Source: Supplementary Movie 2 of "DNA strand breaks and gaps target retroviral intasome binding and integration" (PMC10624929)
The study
The authors use purified prototype foamy virus (PFV) intasomes, complexes of viral integrase and viral DNA ends, and film how they interact with short target DNAs that are intact or carry defined lesions. No cells are present.

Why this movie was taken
It is the representative recording for a 60 bp target DNA with a 1-nucleotide gap carrying a 5'-phosphate. The target DNA is fixed to a passivated flow-cell surface and labelled with Cy5 (FRET acceptor); the intasomes carry Cy3 (FRET donor) on viral DNA. Left half: Cy3 emission; right half: Cy5 emission of the same field. TIRF, 100 ms frame rate. By the general protocol, a red laser first excites Cy5 directly for 20 s to locate the DNA, then a green laser excites Cy3; 5 nM intasomes are infused 10 s after the switch and recorded for 2.5 min. Under green light, Cy5 signal can come from FRET or bleed-through of very bright Cy3. No clock or scale bar is printed; the file contains repeated frames, so its exact timing is unsure.

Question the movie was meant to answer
Do intasomes interact with this gapped target DNA, and if so, how do Cy3 and Cy5 signals behave at individual spots over time?

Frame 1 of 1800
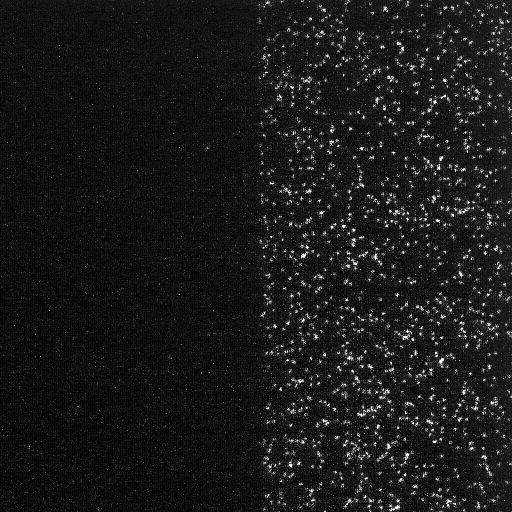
The system is a purified encounter between a retroviral integration machine and a damaged DNA target. In the PFV intasome, a tetramer of integrase holds two viral DNA ends. From other work, it searches along target DNA and only rarely integrates [PMC4848512]; to integrate, it bends the target sharply in the active-site cleft and joins the viral 3' ends to the two strands 4 bp apart. The target here is a 60 bp duplex with a 1-nucleotide gap bearing a 5'-phosphate, which resembles a base-excision repair intermediate. The missing nucleotide probably makes a flexible hinge that could ease bending, so the experiment asks whether intasomes linger there. An intasome that settles with its Cy3 within several nanometres of the DNA's Cy5 should pass energy to it; one bound farther away on this roughly 20 nm duplex may show Cy3 alone.

For now the DNA appears to be waiting by itself. About a thousand discrete Cy5 spots mark tethered targets, many probably single molecules, while the Cy3 half is essentially dark. This fits the direct red-excitation step, before intasomes enter. Red light barely excites Cy3, so the darkness alone cannot prove their absence, and these Cy5 spots report where DNA sits, not FRET.

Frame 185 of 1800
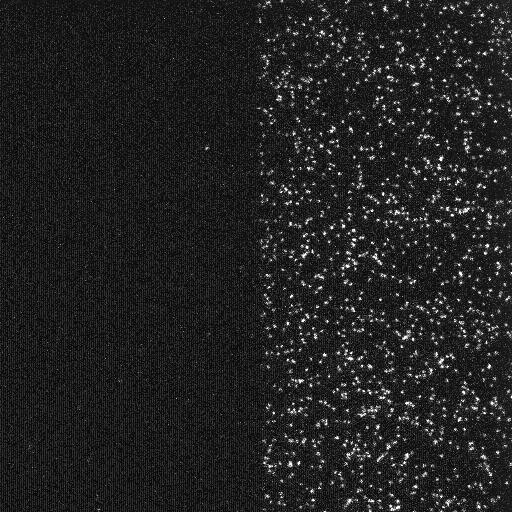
The target DNA is still waiting, firmly tethered and with no sign of an intasome encounter. The same constellation of Cy5 spots persists through the interval, and small differences in individual brightness are no larger than flicker. The surface attachment therefore holds, and most Cy5 dyes survive continued excitation without obvious bleaching. If the file plays at the stated frame rate, about 18 s have passed, which fits the 20 s red-laser step.

This stability gives a useful baseline. A widespread loss of Cy5 soon after this would more likely mean the switch to green light than DNA leaving the surface, and most targets should still carry an acceptor able to report a nearby Cy3. The one faint point that stays put in the Cy3 half was already there at the start, so it is probably a fixed contaminant or detector feature rather than an arriving intasome.

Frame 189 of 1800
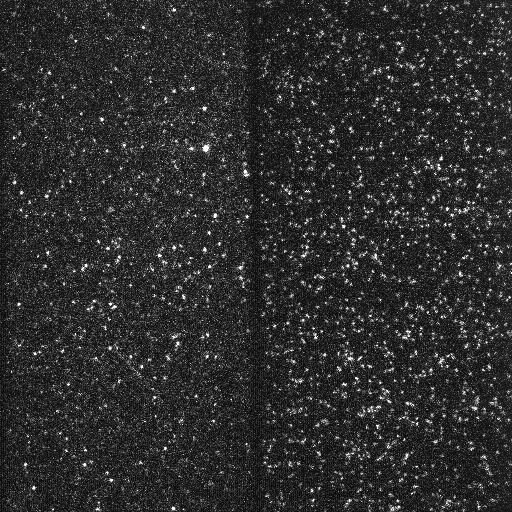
The DNA and any intasomes have probably done nothing new here; what changed is which dyes are being excited. Emission in the Cy3 half rises across the whole field within about three frames, as scattered points over a raised background, which fits the green laser coming on. Binding would be too slow: at 5 nM, even a fast association rate of about 10⁷ per molar per second would fill only a percent or two of targets in 0.3 s. By protocol, infusion is still about 10 s away, so these points are probably surface impurities or residual fluorophores, a background that later arrivals must be judged against.

The target DNAs keep their positions but their Cy5 signal weakens. This is probably residual direct excitation in a frame straddling the laser switch, not FRET, since far more Cy5 spots than Cy3 points remain. The earlier fixed point flares strongly, so it is an emitter excited by green light, not a detector feature.

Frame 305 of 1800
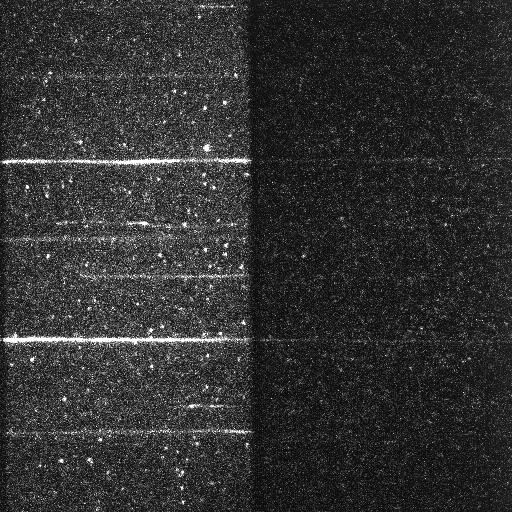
Intasomes have begun to reach the tethered DNA. Labelled material floods in about 29.4 s into the file, some 10.5 s after the switch to green light, as the protocol sets. The Cy3 background rises, as expected from labelled molecules in solution near the surface, and parallel streaks show emitters swept along by flow during one exposure. The brightest span the whole Cy3 field, too intense for single fast-moving dyes, so they are probably aggregates or particles carrying many Cy3. Their faint Cy5-side counterparts look like bleed-through, not FRET.

Before infusion, Cy3 points lay on DNA positions no more often than chance, so they were background. Cy5 at the targets had fallen to about one-sixth of its red-excited level but had not vanished, so green light still excites the dye weakly and shows that the DNA is still tethered. A faint Cy5 point alone is therefore just a target; only a rise above that level can be FRET. Within the first second of infusion about a dozen DNAs show such a rise together with new Cy3, against five in the nine or so seconds before. These are probably the first intasomes docking near the acceptor, although streaks could contribute a few.

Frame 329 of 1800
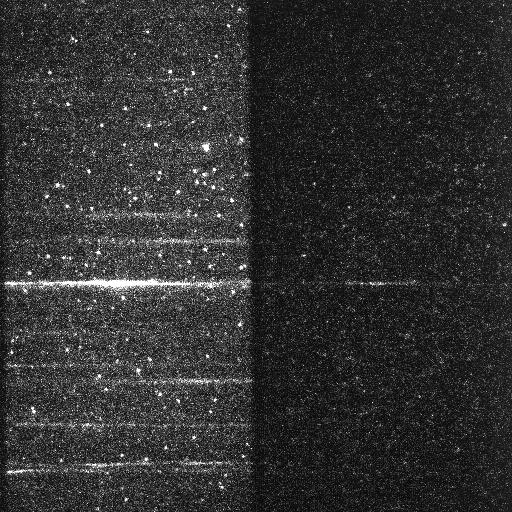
Infusion continues, and intasomes are already sampling the gapped DNA. Within 2.4 s about 20 of the roughly thousand targets gain a Cy3 point together with a Cy5 rise above their weak directly excited level. All of these visits last under about two seconds. About ten pairs are present at the end, with only about one shared with the start, which fits intasomes that dock near the acceptor and soon let go. Cy3 blinking could mimic some losses.

Transport is still the most conspicuous process. Different streaks cross the Cy3 field at each moment, so the probable aggregates pass through rather than settle, and their Cy5 counterparts vary with streak brightness, supporting bleed-through.

Away from the mapped DNA, far more Cy3 points are present. About two-thirds keep their places through the interval while others vanish or appear, as expected for surface contacts and the emitters present before infusion. The Cy5 half shows no field-wide rise, because only a small share of targets is occupied at any instant.

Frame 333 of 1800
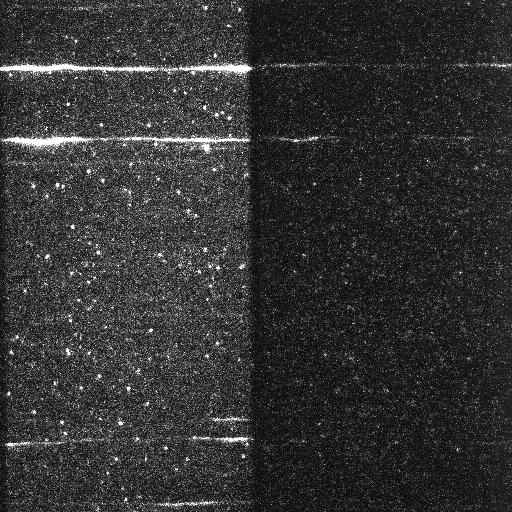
Intasomes keep docking on the gapped DNA, and over this brief 0.4 s step most stay. Of about ten targets with paired Cy3 and raised Cy5 at the start, seven hold both signals throughout, eight more gain them, and about 14 are occupied at the end. A search encounter of about a second or more predicts this, so persistence here does not show stable capture.

Intasome delivery continues: one set of probable aggregates is swept away and brighter ones cross. Their Cy5 counterparts appear and disappear with them, strengthening the bleed-through reading.

Many Cy3 points away from DNA also persist, but others are lost, including much of a cluster near the fixed bright emitter, and new ones appear elsewhere. Much of that turnover is probably brief surface contact, blinking or points near the detection limit. The occupied targets are only about one in seventy, which is why the Cy5 field as a whole does not brighten.

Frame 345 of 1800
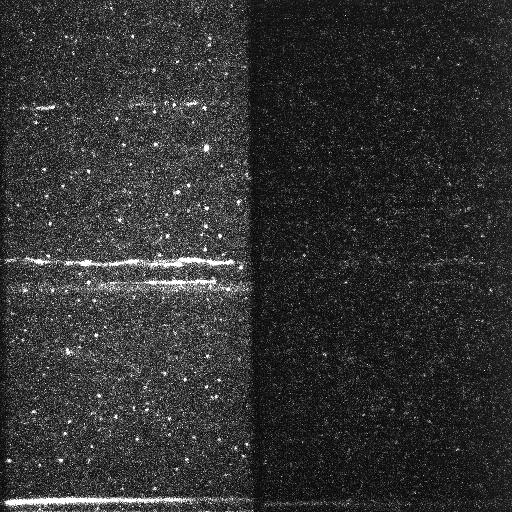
Intasomes encounter the gapped DNA often as a population but briefly at each molecule. Over about 1.2 s some 18 targets gain Cy3 and Cy5 together, while about a dozen earlier visits end. About 14 pairs are present at the start and 18 at the end, with only four shared. The newcomers on DNA therefore do include intasomes close enough for FRET, even though most Cy3 points in the field lie away from DNA and are probably surface contacts.

Nearly all of these visits last under two seconds. PFV intasomes tracked on intact DNA in other work stay about 2 s while searching [PMC4848512], so this persistence cannot show that the gap traps them. Where Cy3 and Cy5 disappear together, departure is the simplest reading, but Cy3 bleaching or blinking would also remove both signals. Probable aggregates keep sweeping through on the flow.

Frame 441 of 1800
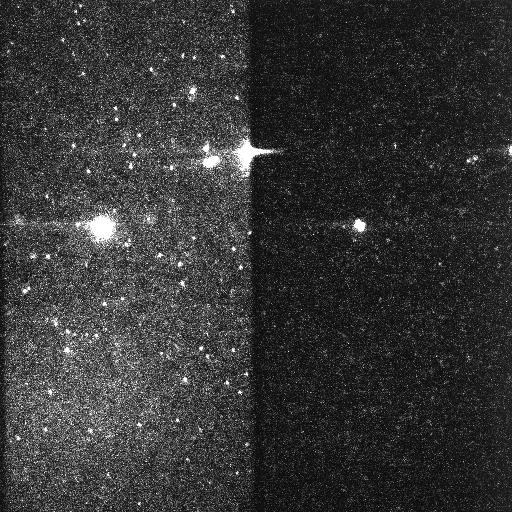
Delivery by flow ends about 35 s into the file, some 6 s after infusion began, leaving intasomes to reach the gapped DNA by diffusion. The long streaks give way within one sampled step, about 0.3 s, to compact bright bodies that change position from moment to moment. Probable aggregates are therefore drifting slowly near the surface, barely moving during a single exposure. Their sharp Cy5 twins match their brightness and location, so these conspicuous Cy5 spots are bleed-through, not FRET.

Between them, single intasomes keep visiting. Over about 10 s some 85 paired Cy3 and Cy5 rises occur on targets, against about 10 at displaced positions, and more than nine in ten last no more than 2 s. At the fastest search pace this is brief sampling rather than capture. Cy3 points away from DNA thin out over the same period, probably as loosely stuck or bleaching emitters are lost.

Few pairs stand out at the very end. The targets' own weakly excited Cy5 is just beginning to fade there, so part of that drop probably reflects focus or illumination rather than intasomes leaving.

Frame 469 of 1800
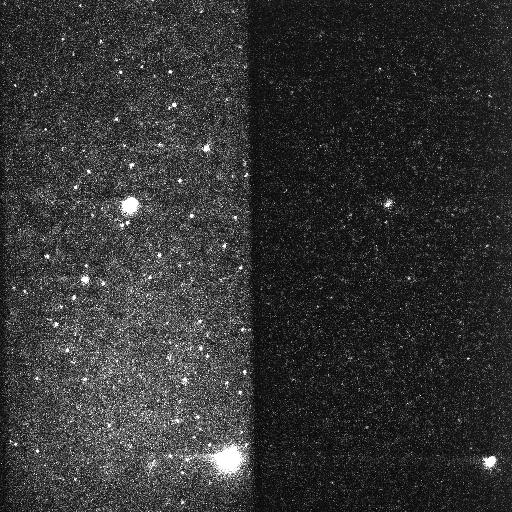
Intasomes are now reaching the gapped DNA by slow diffusion, but a lapse in image quality hides them for part of this interval. From about 44.5 to 46 s the targets' own weakly excited Cy5 falls to about half and blurs, then recovers, so focus or the illuminated layer probably shifted briefly. The emptier Cy5 half during those moments therefore says little about whether intasomes are bound.

Around it, visits continue: about 21 targets gain Cy3 with Cy5, mostly for under 2 s, and about a dozen pairs are present at the end. Two of these arrive as the image recovers, near 46.6 s, at sites that were empty before the blur.

No long streaks return. Probable aggregates enter the thin illuminated layer near the surface, and some dim in place over about 0.5 s, as they would if they drifted away from it. Away from DNA, about 60 of roughly 100 Cy3 points hold their places at both ends; these are probably surface-stuck emitters rather than intasomes held on a target.

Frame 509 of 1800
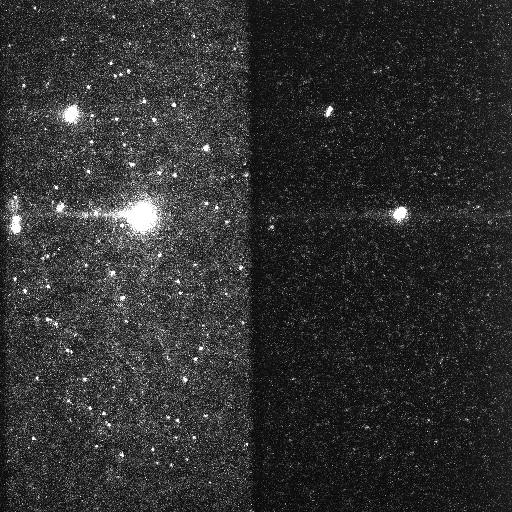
Intasomes keep sampling the gapped DNA, and a few now outstay an ordinary search. Over about 4 s some 48 targets gain paired Cy3 and Cy5, against about six at displaced positions, and nine in ten of these visits last no more than 2 s. About a dozen pairs are present at the start and 16 at the end, with little overlap, so most binding is turnover.

The two intasomes that arrived as the image recovered are exceptions: Cy3 and raised Cy5 persist together at both targets throughout. They outlast the roughly 2 s average on intact DNA, although a long search or a slower step after docking could both explain that.

The rise is FRET rather than bleed-through. A Cy3 point of similar brightness away from DNA gives far less Cy5, and the bright fixed emitter shows no clear partner. Most other lasting Cy3 points lie away from mapped DNA and are probably surface-stuck. Probable aggregates keep drifting in and out, and a very bright one arrives late with a matching Cy5 twin.

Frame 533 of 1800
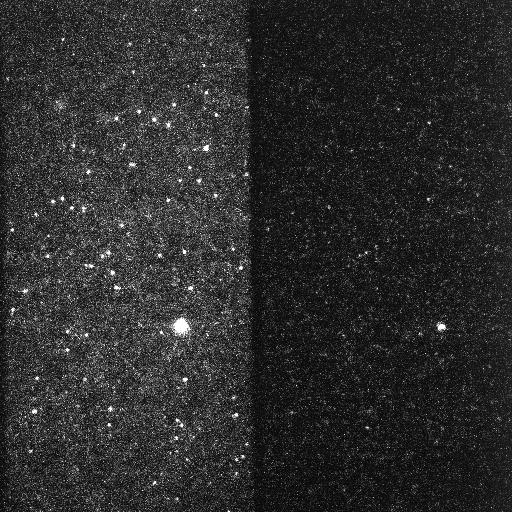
Intasomes keep docking close to the acceptor on the gapped DNA and letting go. Over about 2.4 s some 34 targets gain paired Cy3 and Cy5, against four at displaced positions, and about as many earlier visits end. About 16 pairs are present at the start and 18 at the end, with two shared, so occupancy stays near one target in fifty even as its members change.

The two shared pairs are the intasomes that docked near 46.6 s. They have now kept Cy3 and Cy5 together for almost 7 s, several times the average search on intact DNA in other work. A small class of longer-held complexes therefore exists beside the brief visits; the movie does not show whether they are engaged at the gap, are searching longer, or have joined the DNA.

One probable aggregate dims, brightens and then vanishes, and its Cy5 twin is lost and regained with its Cy3 brightness, again fitting bleed-through.

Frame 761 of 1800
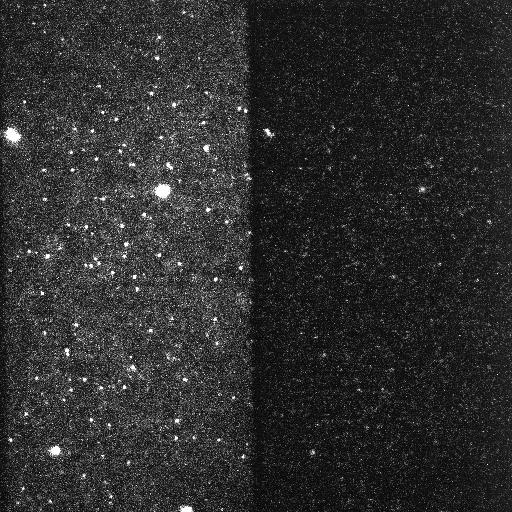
Intasomes visit the gapped DNA steadily, and some now hold on for many seconds. Over about 23 s some 350 paired Cy3 and Cy5 visits begin on targets, against about 33 at displaced positions, or roughly 1.6 visits per hundred DNAs each second. About nine in ten last no more than 2 s, the scale of a search encounter.

A minority behaves differently. At least six pairs arrive and then lose both signals together after about 5 to 13 s, as delayed departure would produce, though Cy3 bleaching would look the same. One of the two intasomes that docked near 46.6 s is still paired after about 30 s. At the other, Cy5 goes dark near 57 s while Cy3 stays, most simply acceptor bleaching, so an unpartnered Cy3 point can still be an intasome on DNA.

Live pairs rise from about 18 to 27, still under three in a hundred targets, so this is a balance of arrival and loss rather than widespread trapping. Probable aggregates still drift through, and their Cy5 twins remain bleed-through.

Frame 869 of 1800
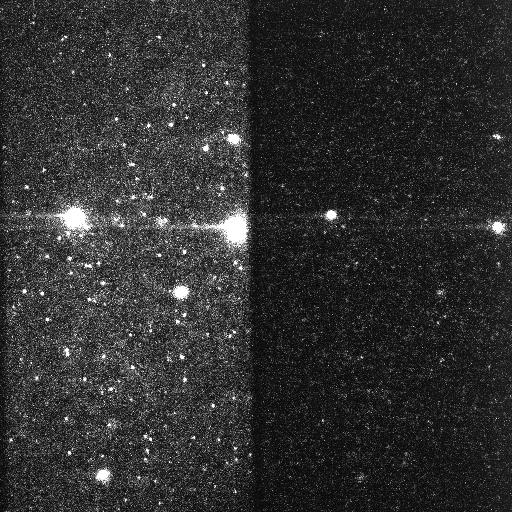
Most intasomes that dock near the acceptor on the gapped DNA come and go, while a few long-held ones show how such complexes end. Over about 11 s some 137 paired visits begin, nearly nine in ten lasting no more than 2 s. Live pairs fall from about 27 to 14. Cy3 usually goes along with Cy5, so acceptor bleaching alone cannot explain the losses; departure is the simplest reading, though Cy3 bleaching or blinking remains possible.

Two pairs that had lasted about 10 and 15 s lose both signals together near 81 s. At another, Cy5 goes dark near 84 s while Cy3 stays, as acceptor bleaching would produce. The pair formed near 46.6 s is still intact after about 40 s.

The persistent Cy3 points are therefore mixed. Most lie away from mapped DNA, where about 70 recur at both ends, and are probably surface-stuck; a minority sit on targets and may be held intasomes whose acceptor has bleached. Drifting aggregates still produce Cy5 bleed-through.

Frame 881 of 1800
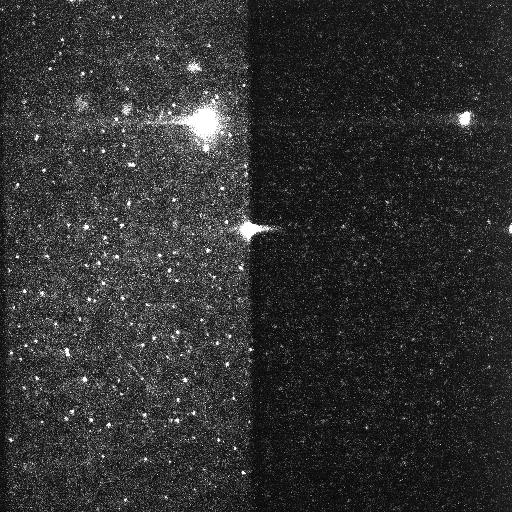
Single intasomes continue to dock and leave the gapped DNA, mostly within a second or two. Over about 1.2 s some 19 targets gain paired Cy3 and Cy5 and about a dozen earlier visits end, so live pairs go from about 14 to 21. This is ordinary fluctuation in a small occupied fraction, about two in a hundred DNAs, rather than the start of accumulation. Loss of both signals fits departure, although Cy3 bleaching or blinking would look the same.

About five pairs hold both signals throughout. For most, one second is within an ordinary search encounter, but the set includes the complex that docked more than 40 s ago. The roughly hundred Cy3 points that also hold their places away from mapped DNA form a separate population, probably stuck to the surface.

Probable aggregates enter, dim and disappear together with their Cy5 twins. One lies at the edge of the Cy3 half, so its glare spilling into the Cy5 half is not acceptor emission.

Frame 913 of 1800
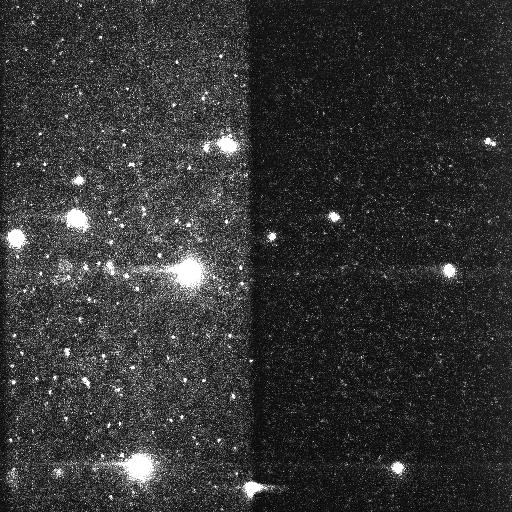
Intasomes still bind the gapped DNA briefly, and the pairs near its acceptor turn over rather than accumulate. Over about 3.2 s some 31 targets gain paired Cy3 and Cy5, while live pairs fall from about 21 to 14. Most visits begin and end within 2 s, as short search encounters do, although Cy3 bleaching or blinking could mimic departure.

A few pairs hold both signals throughout, including the complex formed near 46.6 s and one formed near 85 s, so longer holding continues in a small minority. About 70 Cy3 points away from mapped DNA also keep their sites, which shows why persistence of Cy3 alone does not indicate capture at the gap.

What has increased is the number of probable aggregates in the illuminated layer, from about four to about a dozen. Some linger near one place for about a second while brightening or dimming, and their Cy5 twins follow suit. This is bleed-through from chance arrivals near the surface, so the brighter Cy5 spots now in view do not mean more binding.

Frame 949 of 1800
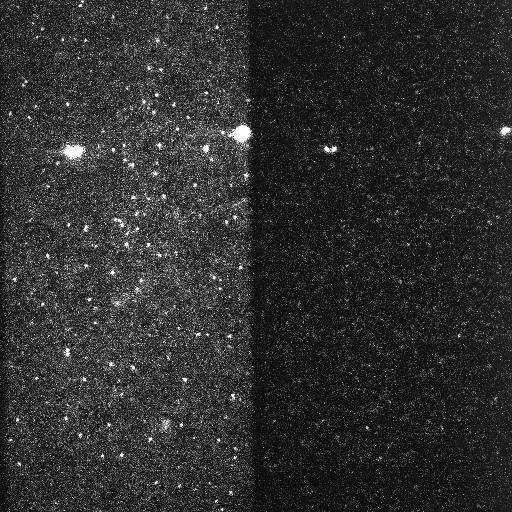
Intasomes go on docking at the gapped DNA and mostly let go within seconds. Over about 3.6 s some 66 targets gain paired Cy3 and Cy5, and live pairs rise from about 14 to 28. That is a busy moment, but the count has swung over a similar range before, and most of these visits last no more than 2 s. The rise is on mapped targets, whereas aggregate glare would fall anywhere, so it is probably real docking. Cy3 bleaching or blinking could still mimic departure.

The pairs formed near 46.6 and 85 s keep both signals throughout, and a few new arrivals also outlast an ordinary search encounter. Bright Cy3 points away from DNA, including the fixed emitter, still show no comparable Cy5, again favouring FRET over bleed-through.

The probable aggregates thin out within about 2 s, then two bright ones appear with Cy5 twins. Their decline supports chance drift near the surface, and their passage leaves no lasting field-wide Cy5 rise behind.

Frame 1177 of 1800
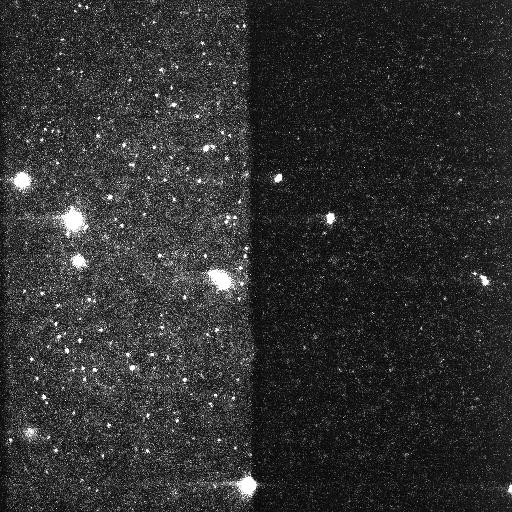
Intasomes keep visiting the gapped DNA, with most visits brief and a small long-held class neither vanishing nor taking over. Over these 23 s some 270 paired visits begin, against about 30 at displaced positions, and nearly nine in ten last no more than 2 s. Live pairs end at about 14.

The long-held complexes end in two ways. The one formed near 46.6 s loses Cy5 near 99 s, after about 52 s, while its Cy3 remains, so the acceptor probably bleached under a still-bound intasome. The one formed near 85 s loses both signals together near 110 s, as departure or Cy3 bleaching would produce. Others take their place. If even a small share of visits ended in a stable strand-transfer product, lasting pairs should have grown steadily; they have not, though acceptor bleaching or a product that breaks apart could hide some.

A new Cy3 point beside the bright fixed emitter recurs over about 8 s. Different probable aggregates occupy the illuminated layer at successive moments, with Cy5 bleed-through twins. Their horizontal tails, some running across both halves, are detector smear, not renewed flow.

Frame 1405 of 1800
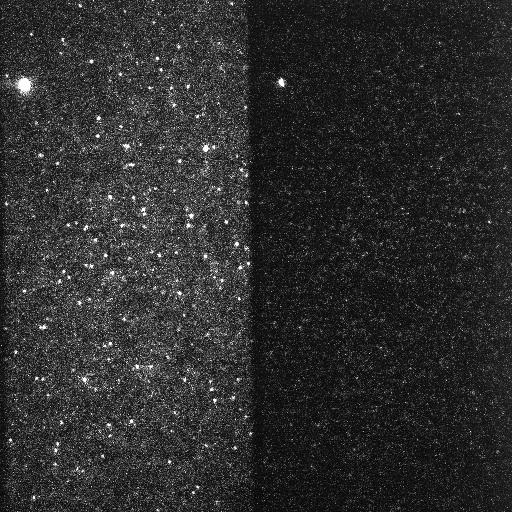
Intasomes still visit the gapped DNA at a steady pace, now nearly two minutes after delivery by file timing. Over these 23 s about 280 paired visits begin on targets, against about 24 at displaced positions, and nine in ten last no more than 2 s. Live pairs stay between about 14 and 17 at the two ends.

Long holding is now unmistakable at a few DNAs. One pair keeps Cy3 and Cy5 throughout the interval, another forms near 118 s and is still intact at the end, and a third holds for about 13 s before both signals stop together. Cy3 can clearly survive tens of seconds of green light, so the loss of brief visits is more likely departure than bleaching.

Away from DNA, Cy3 points slowly increase, from about 160 to 180, and about 90 recur at both ends. This probably reflects intasomes sticking to the surface, and should not be read as capture on DNA.

Probable aggregates appear at different places in successive moments and fall from several to one or two. With little glare left, the Cy5 half looks nearly empty to the eye because its pairs occupy under 2% of targets and are faint.

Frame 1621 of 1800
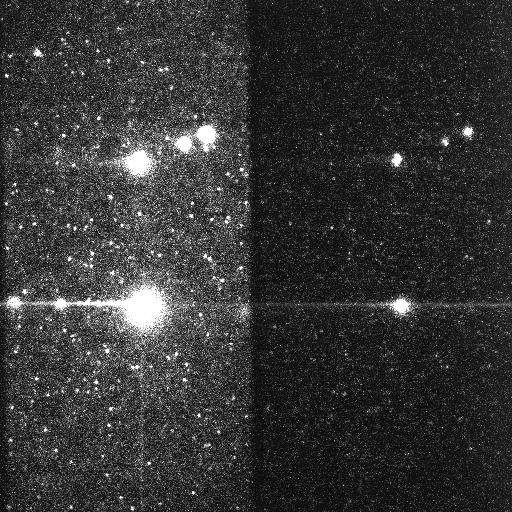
Intasomes still visit the gapped DNA without building up, a little over two minutes after delivery by file timing. Over these 22 s about 250 paired visits begin, against about 35 at displaced positions, and most last no more than 2 s. Live pairs are about 17 at the start and 18 at the end. The complex formed near 118 s keeps both signals throughout, now more than 40 s, while another that had lasted about 45 s loses both together near 146 s. More than a hundred Cy3 points away from DNA recur at both ends, mostly a separate, surface-stuck population.

The conspicuous change is in the probable aggregates. They are nearly absent for part of the interval, then several appear, ending with a very bright one. In other work, purified PFV intasomes clump largely through the carboxyl-terminal domains of the outer integrase subunits [PMC6333793], so ongoing self-association could be producing larger particles, though chance drift into the illuminated layer would look similar. Their Cy5 twins remain bleed-through. Two spots along the brightest one's tail keep nearly the same spacing as beside an earlier bright aggregate, so they are probably optical ghosts, not binding.

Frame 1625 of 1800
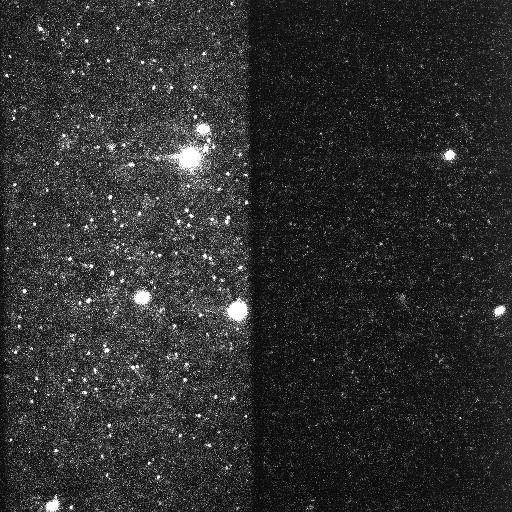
Most intasome contacts outlast this 0.4 s step. About 17 of the 18 Cy3-Cy5 pairs on the gapped DNA persist and about four more appear, while roughly nine in ten Cy3 points elsewhere also hold their sites. Encounters of about a second or more, plus the small long-held class, would give this, so the wholesale replacement over earlier long intervals is turnover between sampled moments rather than flicker from one frame to the next. The complex formed near 118 s is among those that stay.

The probable aggregates rearrange within a few tenths of a second. The brightest is replaced by a much dimmer body close by, perhaps the same particle moving out of the illuminated layer, and another appears near the edge of the Cy3 half. Brightness that falls this fast probably reflects depth more than size, so I would weaken the earlier suggestion of growing clumps. The two spots on the lost aggregate's tail vanish with it, supporting optical ghosts.

